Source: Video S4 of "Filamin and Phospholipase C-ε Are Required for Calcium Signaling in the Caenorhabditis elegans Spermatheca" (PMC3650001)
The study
The spermatheca is a contractile tube of myoepithelial cells that stores sperm. Oocytes enter it, are fertilized and pass on to the uterus through the spermatheca-uterine (sp-ut) valve. The authors film calcium in the spermatheca of living, anaesthetised worms and test what filamin (FLN-1, an actin-binding scaffold protein) and IP3 signalling do in it.

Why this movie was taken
It shows a representative ovulation in a fln-1(tm545) mutant, a likely null or strong loss-of-function allele, for comparison with wild type. The calcium sensor GCaMP3, driven by the fln-1 promoter, brightens when calcium rises. Wide-field fluorescence in one focal plane, roughly a cross-section of the spermatheca; false colour, with cool colours meaning low intensity. Single panel, 100 × 50 µm. The oocyte enters from the right, the distal side; the uterus side is left. The clock (min:s) runs from 00:00 to 33:16 and starts 30 s before oocyte entry; playback is 20 times real speed.

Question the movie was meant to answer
Without filamin, does calcium in the spermatheca change around and after oocyte entry, when and where, and how do the tissue and the oocyte behave?

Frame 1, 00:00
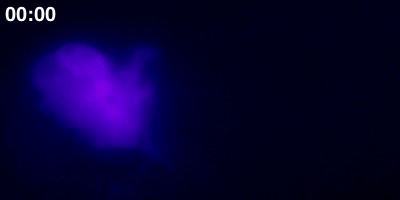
The spermatheca is a single-layered tube of thin myoepithelial cells, with a narrow distal neck facing the ovary, a central bag of sperm-storing cells, and the sp-ut valve leading to the uterus. Contraction of gonadal sheath cells normally pulls the tube open over the mature oocyte, which stretches the wall as it enters. From work on wild type, entry sets off IP3-dependent calcium release from the ER. Repeated calcium pulses then activate myosin on the cells' actin bundles, so the bag squeezes the fertilized egg through the valve. Filamin crosslinks actin and links it to membrane proteins, so it could help cells turn stretch into calcium signals, or transmit the resulting force. The mutant tests whether calcium signalling still starts, and is timed and placed properly, without it.

Now, about 30 s before entry, the spermatheca is empty of an oocyte and at rest: its cells form a compact, folded mass with uniformly low GCaMP3 signal and no local calcium flash. The slightly brighter central band probably marks overlapping folded walls, where more sensor lies in the light path, rather than raised calcium. The oocyte waiting on the distal side is unlabelled and cannot be seen, so its entry will show only through stretching of the spermathecal wall.

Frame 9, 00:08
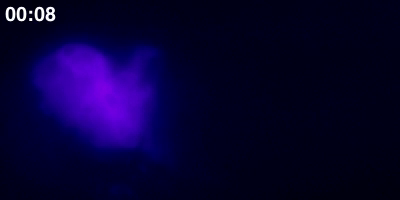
The filamin-mutant spermatheca stays at rest over these 8 s: its cells hold the same low GCaMP3 signal, with no flash or spreading wave, and the folded bag keeps its outline. The distal end has not widened or been drawn outward, so the oocyte has not begun to enter, as expected with about 22 s to go. The steady central band fits the earlier reading of overlapping walls, since a calcium transient would probably have changed in brightness or place over several seconds.

The quiet baseline suggests that losing filamin does not leave these cells continuously firing before they are stretched, although 8 s is too short to exclude occasional spontaneous pulses, and GCaMP3 in false colour could hide a small steady rise in resting calcium. It gives a reference against which any signal at entry can be judged.

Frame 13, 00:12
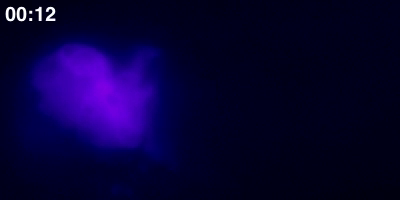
The filamin-mutant spermatheca is still at rest about 18 s before entry. Its cells keep the same low GCaMP3 signal, and no cell flashes and no wave starts at the distal neck, in the bag or toward the uterine side. The centre and distal side of the bag move toward the ovary by only about 0.3 µm, while the uterine side stays in place, and the distal end neither opens nor is drawn over an oocyte. The whole field is slightly brighter in this frame, tissue and background alike, so that is not calcium.

A shift this small, with no calcium rise, is more likely passive than a contraction by the spermathecal cells themselves. Neighbouring tissue may be starting to tug on the distal side, perhaps the gonadal sheath, which in other work contracts more strongly as ovulation nears, but the sheath is not visible here and a slight focus change could look the same. The quiet baseline now covers 12 s, still too short to rule out rare spontaneous pulses.

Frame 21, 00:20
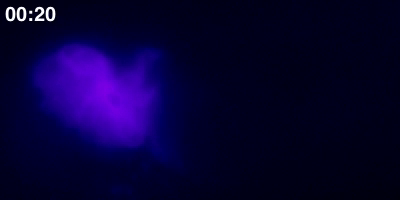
About 10 s before entry, the filamin-mutant spermatheca still shows no calcium response: its cells keep the same low GCaMP3 signal, with no flash or wave at the distal neck, in the bag or toward the valve. What changes is its shape. The distal margin moves toward the ovary by about 1 µm, the centre of the bag by about 0.7 µm and the uterine side by at most 0.3 µm, and the faint tissue at one corner of the distal margin reaches a little farther that way.

Because the movement grows from the uterine to the distal side, the bag is being stretched slightly lengthwise rather than carried along as a whole. This fits a gentle distal pull, probably from the gonadal sheath as it begins to draw the spermatheca over the oocyte, although a small focus change remains possible. The distal end has not visibly opened around an oocyte. If the sheath is pulling, a tug this weak does not trigger detectable calcium release here; the larger stretch of entry is the real test.

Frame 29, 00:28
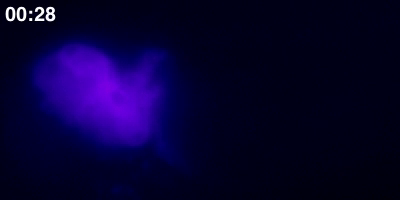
The distal side of the filamin-mutant spermatheca is being drawn farther toward the ovary, about 2 s before entry. The faint distal tissue on both flanks of the neck advances by roughly 1 to 2 µm over the 8 s, and a small dark spot in the central wall, possibly a nucleus that excludes the sensor, follows by about 1 µm. The uterine-side margin stays almost still, so the bag keeps lengthening, a little faster than before. Whole-worm drift would not stretch it this way, which strengthens the case for a pull from the gonadal sheath, although a focus change could still contribute.

The spermathecal cells show no calcium flash or wave, so they are probably being stretched passively. This mild strain does not yet trigger detectable calcium release. The neck has not visibly opened around an oocyte.

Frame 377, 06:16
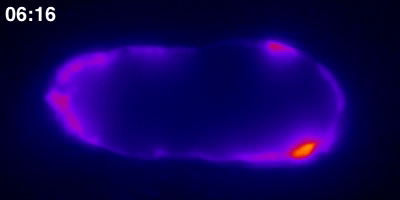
The oocyte has entered, and calcium signalling has begun without filamin. From about 00:40 the distal neck opens over the oocyte, and the folded bag of about 34 µm is stretched to nearly 80 µm by 01:24. The distal end rounds shut by about 02:00, and the sac settles at about 74 µm around the dark, unlabelled oocyte.

The first response comes as that stretch nears its end. Between 00:56 and 01:04 GCaMP3 rises three- to fourfold in the sp-ut valve region and adjoining uterine end of the bag, then fades by 01:20, leaving a small bright spot at the valve. In wild type the valve also flashes when the oocyte enters (PMC7340503). In the companion double mutant that also lacks PLC-1, which makes IP3, the bag stretches around the oocyte without this flash, so it probably reports IP3-driven release rather than thicker tissue.

The bag cells respond more slowly. The uterine end brightens gradually from about 03:20. A spot near the distal end, and a weaker one across from it, strengthen from about 04:30 and now flicker every 12 to 30 s. No wave sweeps the bag, and the wall is only slightly indented, with no strong squeeze and no egg emerging.

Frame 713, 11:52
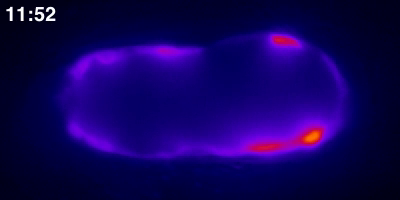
More than 11 minutes after entry, the filamin-mutant spermatheca still holds the oocyte, and its calcium signalling changes from local flicker to pulses that reach across the bag. Until about 10:00 the activity is mostly distal: the spot across from the strongest one roughly doubles and falls back, peaking every 16 to 30 s, while the strongest spot stays high with smaller dips and mid-bag cells follow only weakly. At 10:20 a pulse first lifts GCaMP3 in mid-bag cells on both flanks, and another follows near 11:00. Distal cells lead mid-bag by about 4 s, so signal is probably passing between neighbours, perhaps through gap junctions.

The distal half shifts sideways by 1.5 to 2 µm at 11:36 and is back by 11:40, while the uterine end hardly moves. Both distal walls move together, which suggests bending rather than squeezing. The sac is still about 73 µm long and has not narrowed.

The uterine end has become blunter and fallen to roughly half its 06:00 signal, while its rim has drawn back by about 3 µm. Its cells may have lower calcium, be stretched thin or have left focus; no egg is seen passing the valve. In other work wild-type eggs usually leave within several minutes. Filamin depletion disrupts anchoring of the actin bundles and leaves the tissue unable to contract (PMC11518831), which could explain retention despite pulsing.

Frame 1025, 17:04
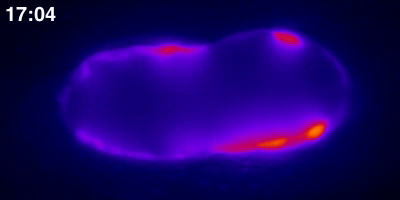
The filamin-mutant spermatheca still holds the oocyte more than 16 minutes after entry, but its cells now fire together in repeated, bag-wide calcium pulses. Clear pulses peak at 13:52, 14:28, 15:16 and 16:36, with a smaller one near 15:56, so they come 36 to 48 s apart. Each lifts GCaMP3 along the distal flank and in the patch across from it beside the indentation, and more weakly near the uterine end. The distal flank leads mid-bag by about 3 s, which suggests spread toward the uterus, probably through gap junctions or shared wall tension. At 17:04 signal is climbing again after the 16:36 pulse. The strongest distal spot stays almost steady, so lamp changes do not explain the pulses.

The tissue does not squeeze. During the 14:28 pulse the sac jumps toward the ovary by about 2 µm, but both flanks and the tissue outside move with it, so the body probably shifted. From about 15:40 the blunt uterine end rounds out by about 3 µm toward the valve, through slow reshaping or a focus change; no egg emerges. The sac keeps its width and a length of about 73 µm.

Coordination is therefore present, at least partly, without an effective contraction. That fits poor force transmission through the actin network without filamin, although weak myosin activation or an unopened valve could also retain the egg.

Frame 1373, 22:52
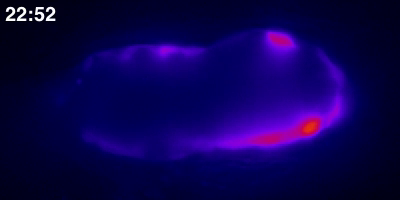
The filamin-mutant spermatheca still holds the oocyte more than 22 minutes after entry, while its calcium pulses become larger, pause for about a minute and resume. From 18:16 to 20:32 pulses come 28 to 40 s apart and grow. Mid-bag cells on both flanks rise nearly together, and by 19:16 they fall close to baseline between pulses, so release is turning fully on and off.

After a smaller pulse at 21:16 the whole bag quietens. Even the strongest distal spot falls to half by 21:40, then recovers by 22:00 as the distal rim brightens to about twice its earlier level and looks more folded. That spot had ignored most pulses and might have been thick tissue, but this dip shows it carries calcium signal, unless focus briefly changed.

Pulses return near 22:12 and 22:36. In the second, the distal flank rises 2 to 3 s before mid-bag and the uterine half, which suggests distal-to-uterine spread, probably by gap junctions or local tension, although the order is close to the frame spacing. By 22:52 the uterine half is nearly dark. The uterine rim is faint and uneven, and no egg is seen leaving. The distal spots sit only 1 to 2 µm closer to the uterus. Calcium signalling is outlasting effective contraction, which favours weak force transmission, though a closed valve remains possible.

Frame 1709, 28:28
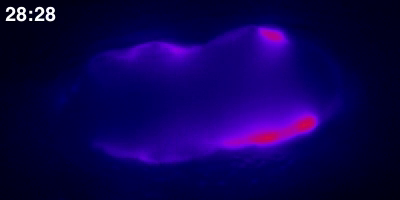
The filamin-mutant spermatheca has become a regular calcium oscillator around the trapped oocyte, about 28 minutes after entry. Twelve large pulses run from 23:04 to 28:08, one about every 28 s (24 to 32 s), each roughly 8 to 12 s wide. In the later ones mid-bag cells on both flanks rise three- to fivefold and return to a low level. Cells that looked nearly dark at 22:52 can therefore still release calcium; low signal there reflected rest between pulses. A sustained IP3 and ER release cycle in a wall that stays stretched could set this rhythm. The distal spots change far less than mid-bag, so the lamp is not flickering.

The distal flank leads by about 2 to 4 s from 24:24 to 26:16, but by 27:40 all regions rise within one 4 s frame gap, so cells are becoming more synchronous.

The wall barely responds: bag width stays within about 1 µm through the pulses, whereas in the companion wild-type recording the distal bag narrows from about 29 to 20 µm in just over a minute as it expels the egg. The distal rim has faded, and the bright uterine margins end 2 to 3 µm farther from the valve, through lower calcium, focus or slow retraction; no egg is seen emerging. Strong, near-synchronous calcium without a squeeze further favours failed force production or transmission downstream of calcium, although a closed valve could add resistance.

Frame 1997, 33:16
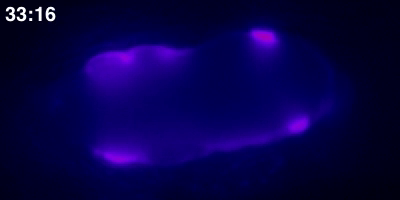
The filamin-mutant spermatheca still holds the oocyte nearly 33 minutes after entry, when the recording ends, but its calcium rhythm slows and stops. Seven more pulses peak from 28:36 to 31:56, and their spacing stretches from 28 to 36 s while each broadens from about 12 to 28 s. From about 30:08 mid-bag cells rise 2 to 4 s before the distal flank, so the earlier distal lead has reversed; this is close to the frame spacing but holds for four pulses.

No pulse follows the one at 31:56. GCaMP3 in mid-bag and along the distal flank fades over the last 80 s to about a third of its peak or less, while cells nearest the uterine end on both flanks stay raised and stop pulsing. Slower, broader pulses before the stop suggest that release or clearance of calcium is running down, perhaps through falling IP3, depleted ER stores or light damage. Sustained signal at the uterine end argues against simple bleaching.

In the last 8 s the sac slides 1 to 2 µm toward the uterus, but the surrounding tissue moves with it, so this is body movement rather than a squeeze. The bag has not visibly narrowed and no egg is seen leaving. Filamin loss may disorganize calcium signalling as well as weaken the response to it, since the pulses change in place, timing and direction.

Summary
The spermatheca is a contractile myoepithelial tube. Oocyte entry stretches it, and in wild type the resulting calcium pulses activate myosin to push the egg through the valve. In this filamin mutant, the folded bag is quiet with uniform, low GCaMP3 (00:00–00:28), while its distal side is drawn toward the ovary. The oocyte enters from about 00:40, stretching the bag from 34 to nearly 80 µm by 01:24. The sp-ut valve region and uterine end flash from 00:56 to 01:20. The bag cells respond slowly: two distal spots strengthen from about 04:30 and flicker locally. From 10:20 pulses reach across the bag, with the distal flank leading. From 18:16 they become large and nearly synchronous, pause between 21:16 and 22:00, then recur about every 28 s from 22:36 to 29:32. They slow, broaden and stop after 31:56. No pulse produces a visible squeeze, and no egg is seen leaving by 33:16. The uterine rim is hard to trace late on, so partial protrusion into the valve cannot be excluded.

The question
Without filamin, calcium in the spermatheca still changes, but it is not turned into expulsion. The first response is the valve-region flash about 30 s after nominal entry, close to its timing in the companion wild-type recording. It is absent in the companion double mutant lacking PLC-1, so stretch or thickness alone probably does not explain it. Bag-wide pulsing appears only from 10:20, by which time the wild-type recording has finished expelling its egg, so bag signalling here looks late; one animal of each kind cannot establish a general delay. The tissue stretches, encloses the oocyte and probably retains it for over 32 minutes. Bag width stays within about 1 µm through the large pulses, whereas the wild-type distal bag narrows by about 9 µm during exit. Filamin depletion disrupts anchoring of actin bundles and contraction (PMC11518831), which fits poor force production or transmission. The movie does not itself measure force, so weak myosin activation or a closed valve could contribute.

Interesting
1. The wall becomes a regular oscillator: pulses about every 28 s from 22:36 to 29:32, then every 36 s, then none. A sustained IP3/ER release cycle in a wall that stays stretched could explain it, and the stop could reflect falling IP3, emptied stores or light damage. Confidence in the rhythm is high, because mid-bag signal rises several-fold while distal spots change little, which excludes lamp flicker. Test with reduced IP3 receptor activity, lower light dose and per-cell traces.

2. The direction of spread seems to drift: the distal flank leads by 2 to 4 s until about 26:16, regions rise together near 28:00, and mid-bag leads after 30:08. The pacemaker may move as distal cells tire. Confidence is moderate, because the lags are close to the 4 s frame spacing. Test with faster imaging and reduced gap-junction coupling.

3. Late on, the bright uterine margins end several micrometres short of a faint spot that is probably the valve. In the wild-type recording the uterine margins draw apart from the valve spot as exit starts, so the mouth could be partly open with the egg bulging through, or these cells could be dim or out of focus. Confidence in the cause is low. Test with volumetric imaging of membrane, valve and eggshell markers.

